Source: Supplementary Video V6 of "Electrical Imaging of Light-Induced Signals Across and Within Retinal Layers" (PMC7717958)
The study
The authors place 500-µm-thick vertical slices of adult mouse retina, cut side down, on a high-density CMOS microelectrode array (4,225 electrodes, 16 µm spacing, about 1 mm²). They project light onto the photoreceptor layer through a 45° mirror beside the array and map the local field potentials over time (electrical imaging).

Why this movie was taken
It shows a slice from a mouse lacking connexin 36 (Cx36 KO), a gap-junction protein, given a 160 ms full-field light stimulus (1,000 × 300 µm, on a dim background of the same size). Single panel; each small square is taken to be one electrode. Colour is extracellular voltage, from -0.17 mV (dark blue) through 0 (white) to 0.12 mV (dark red); the authors read negative (blue) as cell depolarization and positive (red) as hyperpolarization. Recordings were averaged over 12 repeats. The printed clock runs from 0 to 800 ms, about 5 ms per frame; the time of light onset is not marked. Slice outline and retinal layers are not labelled.

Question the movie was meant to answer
How does extracellular voltage vary across the array and over time when a slice without Cx36 receives full-field light?

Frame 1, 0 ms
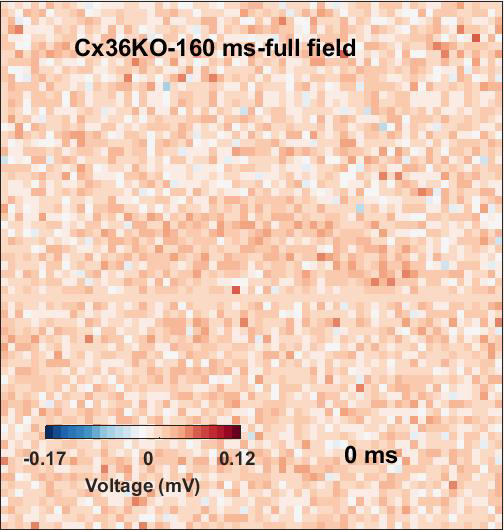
The retina in this vertical slice keeps its layers side by side on the electrodes: photoreceptors, then bipolar, horizontal and amacrine cells, then ganglion cells. In darkness photoreceptors are depolarized and release glutamate. Light closes their cation channels, so they hyperpolarize and release less, which depolarizes ON bipolar cells through mGluR6 and TRPM1 and hyperpolarizes OFF bipolar cells. The currents these layers draw from and return to the extracellular space make the field potentials mapped here.

Cx36 normally forms gap junctions between rods and cones, between AII amacrine cells, and between AII and ON cone bipolar cells. Without it, rod signals lose two main routes into the cone circuitry, although rods still synapse on rod bipolar cells. The experiment asks which light-driven fields remain, and where.

At clock 0 the slice shows no light response yet. Most electrodes sit at about zero (the scale's zero tick falls on the same pale tone as one unresponsive electrode row), with scattered positive and negative sites, as expected from recording noise left after averaging. A faint band about 0.01 mV positive crosses the middle of the array, next to a patch about as far below zero; they might reflect the tissue's position, slow standing currents or the tail of the previous repeat, but are too weak to assign to a layer. Because light onset is unmarked, I take this only as a probable pre-response baseline.

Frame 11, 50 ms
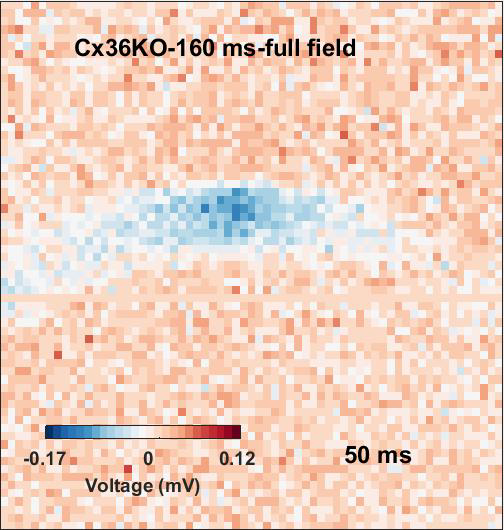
The slice is now responding: a layer-shaped stretch of retina is drawing current from the extracellular space, which the authors read as depolarization. It stays near baseline through 15 ms, begins losing positive voltage by 25 ms, turns clearly negative by 35 ms and deepens to roughly -0.1 mV at its strongest by 50 ms.

Photoreceptors hyperpolarize to light, so the sink probably reflects neurons downstream, such as ON bipolar cells depolarizing as TRPM1 channels open, perhaps joined by amacrine and ganglion cell dendrites. The layer cannot be named without the slice outline. The sink arches along the tissue about eight electrodes (130 µm) thick, strongest at its centre, possibly because light delivery, tissue health or electrode contact varies.

On the convex side facing the strongest stretch, a zone about six electrodes (100 µm) deep turns 0.01 to 0.02 mV more positive as the sink grows, and fades farther away. That pairing in time and place fits return current. The sink overlaps the faint baseline band, making a tissue origin for that band more likely. Cx36 is therefore not required for this response, though this movie cannot show whether its loss weakens it.

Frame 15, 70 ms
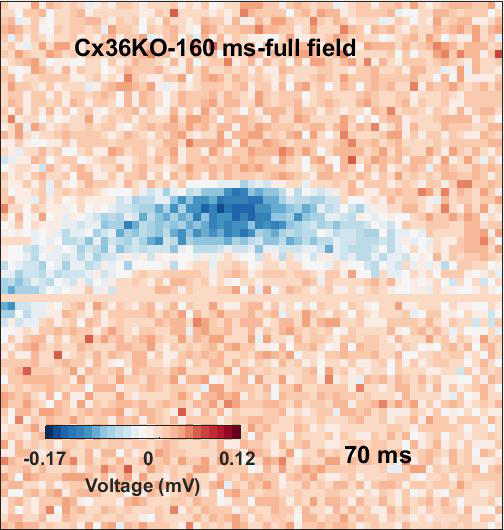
The responding layer is still recruiting depolarizing current. Its sink deepens at each step, the core going from about -0.1 mV to about -0.14 mV, with a smaller gain between 65 and 70 ms that may mark the approach to a peak. This gradual rise fits ON bipolar cells, whose TRPM1 channels open as the mGluR6 G-protein signal decays, though inner-retinal synaptic currents could contribute.

The sink now follows the arch across most of the array, including a growing patch at one end, yet stays about eight electrodes thick. The current therefore remains confined to the same layers. The flanks deepen along with the centre, so this is probably a weaker or slower response to the same light rather than spread from cell to cell.

Facing the core on the convex side, and also on the concave side, voltage rises a little further, by about 0.007 mV. This probably means that return current spreads broadly through tissue and bath, because no narrow source layer stands out. Without an outline, the convex zone could be either retina or bath beyond the slice.

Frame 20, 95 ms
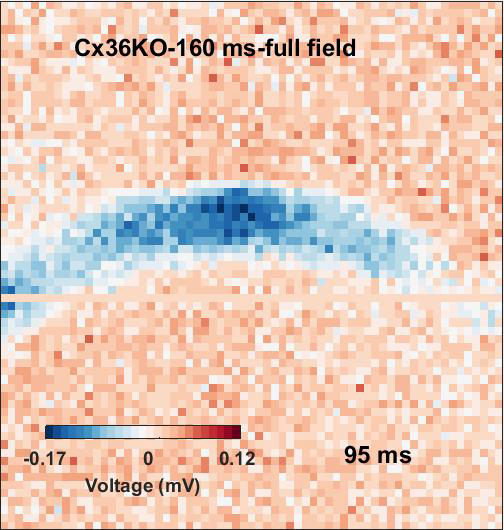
The responding layer is still gaining depolarizing current, but more slowly. Its core deepens only from about -0.14 to -0.15 mV, with a few electrodes near the scale's -0.17 mV limit by 95 ms. I took the small gain at 65-70 ms as a possible approach to a peak, but no peak has come yet.

The strong part of the sink broadens along the arch and toward its concave side, while its convex edge stays fixed. The flanks keep strengthening in place, which supports a weaker or slower response there rather than travelling activity.

If light began near clock 0, it is still on, so ongoing suppression of photoreceptor glutamate release could be holding TRPM1 channels open in ON bipolar cells. Slower rod bipolar cells, whose rod input does not need Cx36, may be adding current, as may inner-retinal synapses or Müller glia responding to potassium. The voltage map cannot separate these. Surrounding positivity shows no clear change.

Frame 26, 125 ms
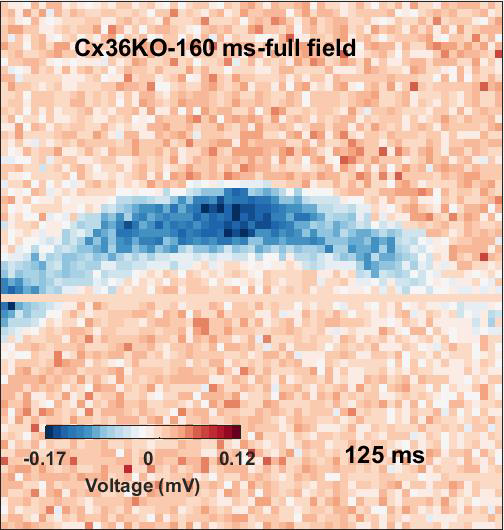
The responding layer is settling into a sustained depolarization. Over these 30 ms its core deepens only slightly, staying near -0.15 mV with scattered electrodes at the scale limit, so the fast rise is over. Clipping at that limit could hide a little further growth, but the core's neighbours also gain slowly.

Most of the gain is on the shoulders, where weaker stretches fill in and the strong response becomes more even along the arch. Both edges of the sink stay put, so the same layers keep carrying the current.

If light began near clock 0, photoreceptors are probably still hyperpolarized and releasing little glutamate, which would hold TRPM1 channels open in ON bipolar cells. Rod bipolar cells or potassium-driven Müller currents could add the slow part. Whatever the mix, this persistence does not require Cx36 coupling. A few electrodes beyond one convex shoulder look more positive, too sparse to call a return-current layer.

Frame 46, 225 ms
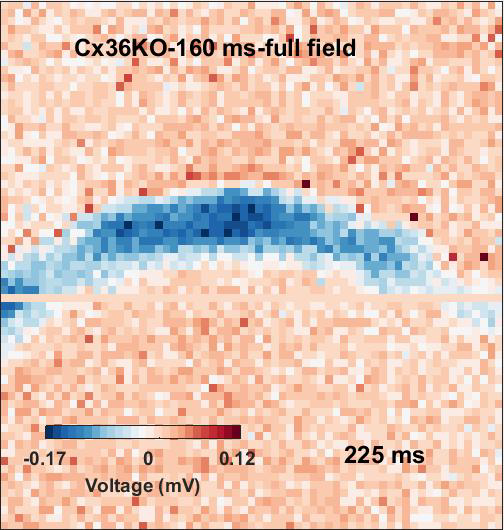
The slice holds its depolarization, but it has peaked and the strongest part is starting to ease. The sink's core stays level from about 140 to 185 ms, then fewer electrodes stay at the scale limit by 225 ms. The flanks level off by about 175 ms and lose little by 225 ms. Had light begun near clock 0, it would have ended near 160 ms, and the core would have begun to ease about 30 ms later, close to its delay at onset. Persistence afterward would fit slowly recovering rods driving rod bipolar cells, a synapse that does not need Cx36, or potassium-driven Müller glia currents.

A new positive signal follows the sink's convex border. A narrow, patchy fringe, about one electrode wide, stands out from about 160 ms against the broad positivity already there, and a few fixed sites reach the scale's positive limit between 180 and 225 ms. The scattered positivity I called too sparse at 125 ms is now organized. Because the fringe grows while the core levels off and the broader positivity stays flat, it is probably not just passive return current. A slower hyperpolarizing layer is possible, perhaps photoreceptors, but such isolated sites could also reflect electrode contact or drift at a tissue edge.

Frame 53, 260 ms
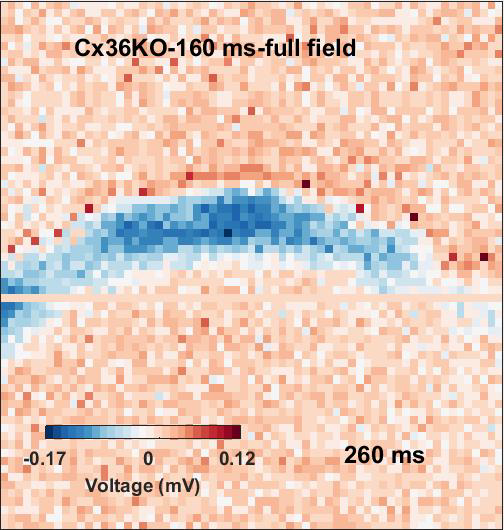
The responding layer is now repolarizing along the whole arch, slowly and in place. The core eases in small steps from about -0.15 mV toward -0.12 mV, electrodes near the scale limit dwindle to one, and both flanks weaken too. The edges barely move, so the same cells are probably losing inward current without activity moving to another layer. If light ended near 160 ms, photoreceptors are probably resuming glutamate release, which would reactivate mGluR6 and close TRPM1 channels in ON bipolar cells. Slow rod recovery or Müller cells clearing potassium could explain the gradual decline.

The convex fringe strengthens slightly and becomes more continuous over the centre as the sink shrinks, which further weakens simple return current as its cause. Its lateness also argues against plain photoreceptor hyperpolarization, which must precede the bipolar response, unless the sink's spreading negative field had masked it. The saturated sites stay on the same electrodes, so a contact or tissue-edge effect remains possible there.

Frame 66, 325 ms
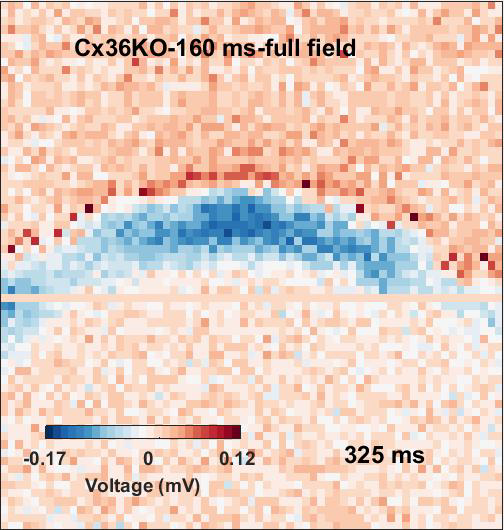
The slice is now repolarizing unevenly. One half of the arch keeps losing depolarizing current, with its shoulder and outer end fading in place. The centre holds near -0.12 mV, losing its last electrode near the scale limit. The opposite flank, which had been weakening until about 260 ms, deepens again by about 0.013 mV but stays short of its earlier peak. Most of that gain lies on its concave half and continues into the tissue or bath beyond, so it may belong to a wider negative shift rather than to renewed current in the same layer. Because the change is slow and in place, regional differences in light dose, photoreceptor recovery or potassium clearance are more likely than a travelling wave. If light ended near 160 ms, a late OFF-pathway current is also possible.

The convex fringe strengthens step by step into a nearly continuous line over the centre, while the concave side drifts by about 0.01 mV, from slightly positive to slightly negative. Opposite changes on the two sides suggest a slow transretinal dipole. If the photoreceptors face the convex border, this would fit slow PIII, in which Müller cells carry potassium current from an inner-retinal sink to a distal source [PMC10351385]. Common baseline drift alone would not explain it.

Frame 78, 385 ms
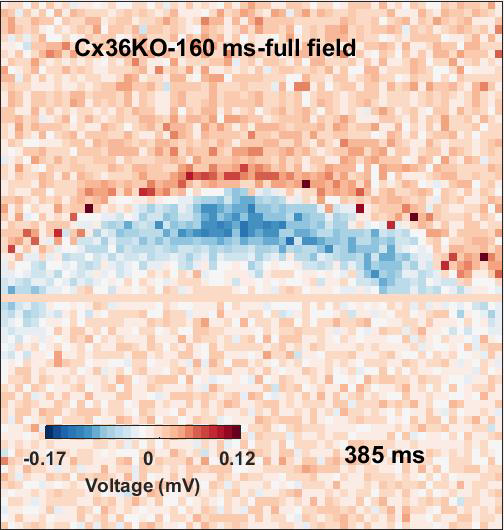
The responding layer is now repolarizing along the whole arch, including the flank that was still deepening before 325 ms. The core eases step by step from about -0.12 to about -0.10 mV and the outer ends fade further, while the strongest responses shrink toward the centre. The sink declines in place without an abrupt drop. This fits ON bipolar cells gradually losing TRPM1 current as photoreceptor glutamate returns, with the lagging flank probably on a later time course. Slow potassium clearance by Müller cells would look similar.

The convex fringe holds nearly steady as the sink weakens, again arguing against simple return current. Its persistence could reflect a slow Müller current, as in slow PIII, although a shrinking negative field nearby could also help maintain it. The concave side shows no clear further drift, so this interval adds no support for the transretinal dipole I proposed. Fixed saturated sites may still reflect contact or edge effects.

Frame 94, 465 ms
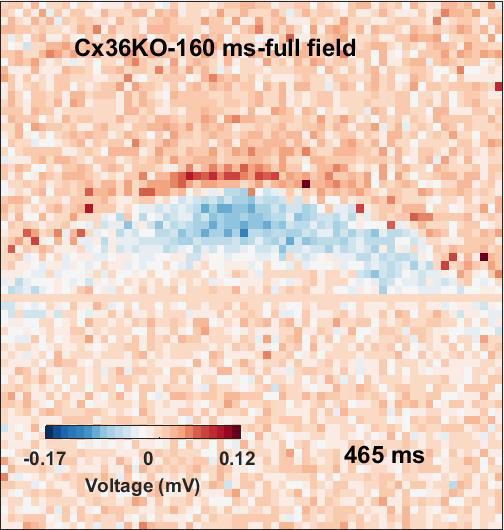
The responding layer keeps repolarizing in place. Its core eases from about -0.10 to about -0.075 mV at a nearly steady pace, and the outer ends fall to about -0.03 mV, so they still carry a weak response. The lagging flank now fades with the rest. This gradual tail, without rebound or a second response, fits returning photoreceptor glutamate closing the remaining TRPM1 channels in ON bipolar cells, or Müller cells slowly clearing potassium. In cat retina, barium removes such a slow tail while sparing the faster bipolar component [PMC10351385].

The convex fringe now behaves differently along the arch. Over the centre it stays strong and even slightly more continuous while the sink beneath it shrinks, so a separate slow source, such as a Müller current like slow PIII, remains plausible. Toward the flanks, several formerly saturated sites relax, which makes a constant electrode fault unlikely there and suggests a tissue signal, though slow electrode drift is possible. Two other sites stay saturated, so contact or edge effects could still explain those. The concave side shows no clear matching change.

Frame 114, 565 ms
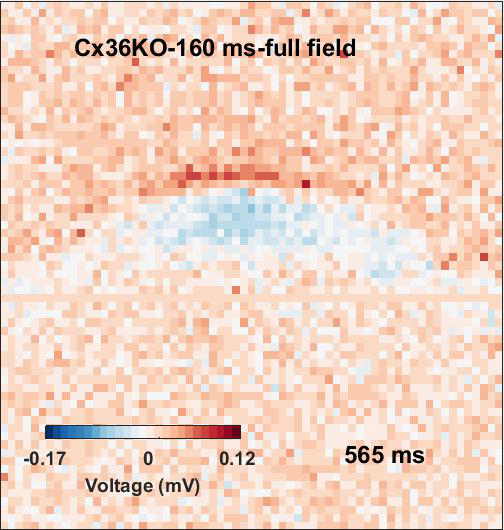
The responding layer keeps recovering: its core eases from about -0.075 to about -0.055 mV, and the outer ends and lagging flank fall to about -0.02 and -0.03 mV. The depolarization is still deepest where the response was strongest, so the layer recovers in place. The decline seems to pause near 500 ms, but the whole array shifts negative then and returns by 530 ms, so this is probably common baseline fluctuation rather than renewed bipolar activity. The smooth tail still fits TRPM1 channels closing in ON bipolar cells, or Müller cells clearing potassium.

The convex fringe over the centre loses only about a tenth of its amplitude while the core loses more than a quarter and the arch as a whole about a third, so the two probably have different sources or clearance rates. A slow Müller current remains a candidate. The two sites that had stayed saturated now relax as well, which weakens the case for a fixed fault, although slow electrode recovery at a tissue edge remains possible.

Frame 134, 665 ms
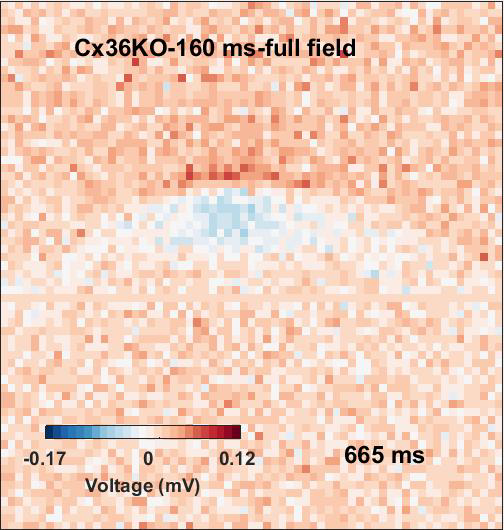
The responding layer is settling onto a slow tail, and its centre still holds a depolarization about a third as large as the peak. The core eases only from about -0.055 to about -0.05 mV relative to the rest of the array, while the lagging flank falls to about -0.02 mV. The outer shoulders stay near that level, hard to see electrode by electrode but clear when averaged along the arch. The slowing fits a long tail rather than a new response: either rods that got the most light are still recovering and keep some TRPM1 current flowing in rod bipolar cells, or Müller cells are clearing the last of the potassium change. Neither needs Cx36.

The convex fringe now weakens more clearly than the core. Its line over the centre breaks into fewer strong electrodes, and the last nearly saturated site relaxes stepwise. That fading strengthens the case against a fixed electrode fault. The fringe held while the sink fell earlier and now falls while the core nearly holds, so a single source-sink pair is unlikely, though slow drift at a tissue edge could contribute.

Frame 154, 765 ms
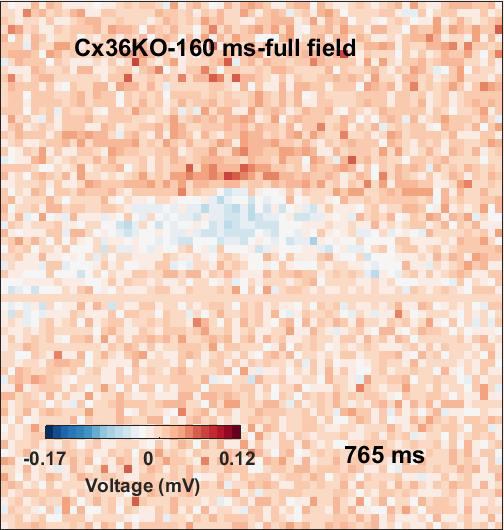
The responding layer keeps about 30% of its peak depolarization, and what remains is becoming more even along the arch. The core eases only from about -0.05 to about -0.045 mV relative to the rest of the array, while one shoulder and one outer end turn slightly more negative, to about -0.025 mV, mostly by 700 ms. Recovery in the flanks has therefore stalled rather than finished. Slow rod recovery sustaining a little TRPM1 current in rod bipolar cells, or Müller cells still redistributing potassium, could explain this layer-wide residue. Slow baseline drift within the tissue could explain the recent change in the shoulders, because that change is only about 0.005 mV.

The convex fringe keeps fading, leaving only a short run of strong electrodes over the centre. Fringe and core now decline together, so a shared slow process, such as Müller potassium currents, remains possible at this stage. No rebound or distinct second response appears.

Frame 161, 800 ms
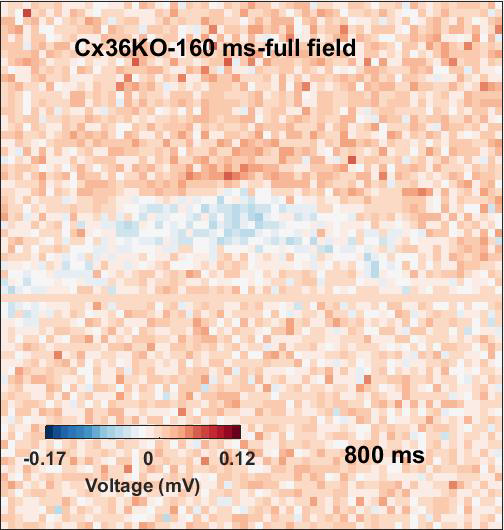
The responding layer has stopped recovering and holds its weak depolarization to the end of the recording. The core stays about 0.045 mV below the rest of the array. The shoulders read about 0.005 mV more negative than at 765 ms, but most of the array shifts negative by a similar amount, so this is mainly a common baseline change and no late second response need be claimed. A residual rod-driven current in rod bipolar cells, lingering potassium currents in Müller glia or slow drift within the tissue could hold the residue there.

The convex fringe loses about another 0.01 mV over the centre, part of it through that common shift, so whether it separates from the core again is uncertain.

Overall, the slice without Cx36 produced a fast, layer-confined sink, a slow recovery in place and a late convex source. In the same study's full-field movie of a control slice, the sink passes the scale limit along the whole arch by about 60 ms and still reaches about -0.13 mV at 800 ms. This knockout slice therefore responds more weakly, less evenly and more briefly, but one slice of each kind cannot show that Cx36 loss is the cause.

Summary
In darkness, photoreceptors release glutamate. Light reduces that release, depolarizing ON bipolar cells through mGluR6 and TRPM1, and these currents shape the extracellular field. The Cx36-lacking slice shows no light response at clock 0. One arched layer, about eight electrodes (130 µm) thick, starts turning negative by 25 ms, which the authors read as depolarization. Its core reaches about -0.1 mV at 50 ms and about -0.15 mV by 95 ms, and is level from about 140 to 185 ms, with its strongest electrodes clipped at the scale limit. It then recovers in place, to about -0.12 mV at 260-325 ms, -0.055 mV at 565 ms and a remainder near -0.045 mV at 800 ms, about 30% of the peak. A broad convex zone facing the centre turns slightly positive as the sink rises. A narrow positive fringe stands out along the convex border from about 160 ms, is strong by 325 ms, outlasts much of the sink and fades late. The sink probably includes ON bipolar current, with possible inner-retinal and Müller contributions. The fringe's source is unknown, and no layer can be named from this movie.

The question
The movie answers the question clearly for the voltage pattern and only partly for its cellular meaning. The retina confines its negative response to one arch, strongest at the centre (95 ms), with flanks that follow different time courses (325 ms). The arch stays in place while it rises within about 100 ms and decays over several hundred. Positive voltage concentrates late on the convex border (325 and 565 ms), while the rest of the array stays near zero, apart from small shifts of about 0.01 mV. A weak negative arch remains at 800 ms. Light onset, slice outline and layers are unmarked, so true latency and cell identity are open. The same study's control slice, under full-field light, also leaves baseline by about 25 ms, but it passes the scale limit along the whole arch by 60 ms and still reaches about -0.13 mV at 800 ms. The knockout response is weaker, patchier and briefer by comparison. With one slice of each, slice health, placement and light dose could account for this as well as Cx36.

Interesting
First, the convex fringe stands out after the sink has levelled off and holds while the sink shrinks. In the study's knockout movie with a local background, a similar fringe forms only over the responding centre, is strongest at about 260-325 ms, after the sink's peak near 205 ms, and fades by 700 ms. That makes electrode drift unlikely and a slow light-driven tissue source likely. Slow PIII, a Müller potassium current with a distal source that barium or loss of Kir4.1 abolishes [PMC10351385], is plausible if photoreceptors face the convex side. Barium and layer staining registered to the array would test this.

Second, all parts of the arch peak by about 185 ms, but one flank deepens again between about 260 and 325 ms while the opposite side keeps declining. Much of this lies on the flank's concave half, within a wider negative shift there. Local light dose, photoreceptor recovery or a slow dipole could be responsible. I am confident of the asymmetry within this averaged record, but not its cause. Reversing the illumination direction and repeating across slices would separate optics from tissue.

Third, the core starts to ease at about 190 ms, some 30 ms after light would end if it began near clock 0, and no sharp OFF transient appears. The flank's later deepening could hide a slow OFF component. Confidence is low because light timing is unmarked. Longer flashes with marked timing, L-AP4 to suppress ON bipolar responses, and cone-isolating backgrounds would help.

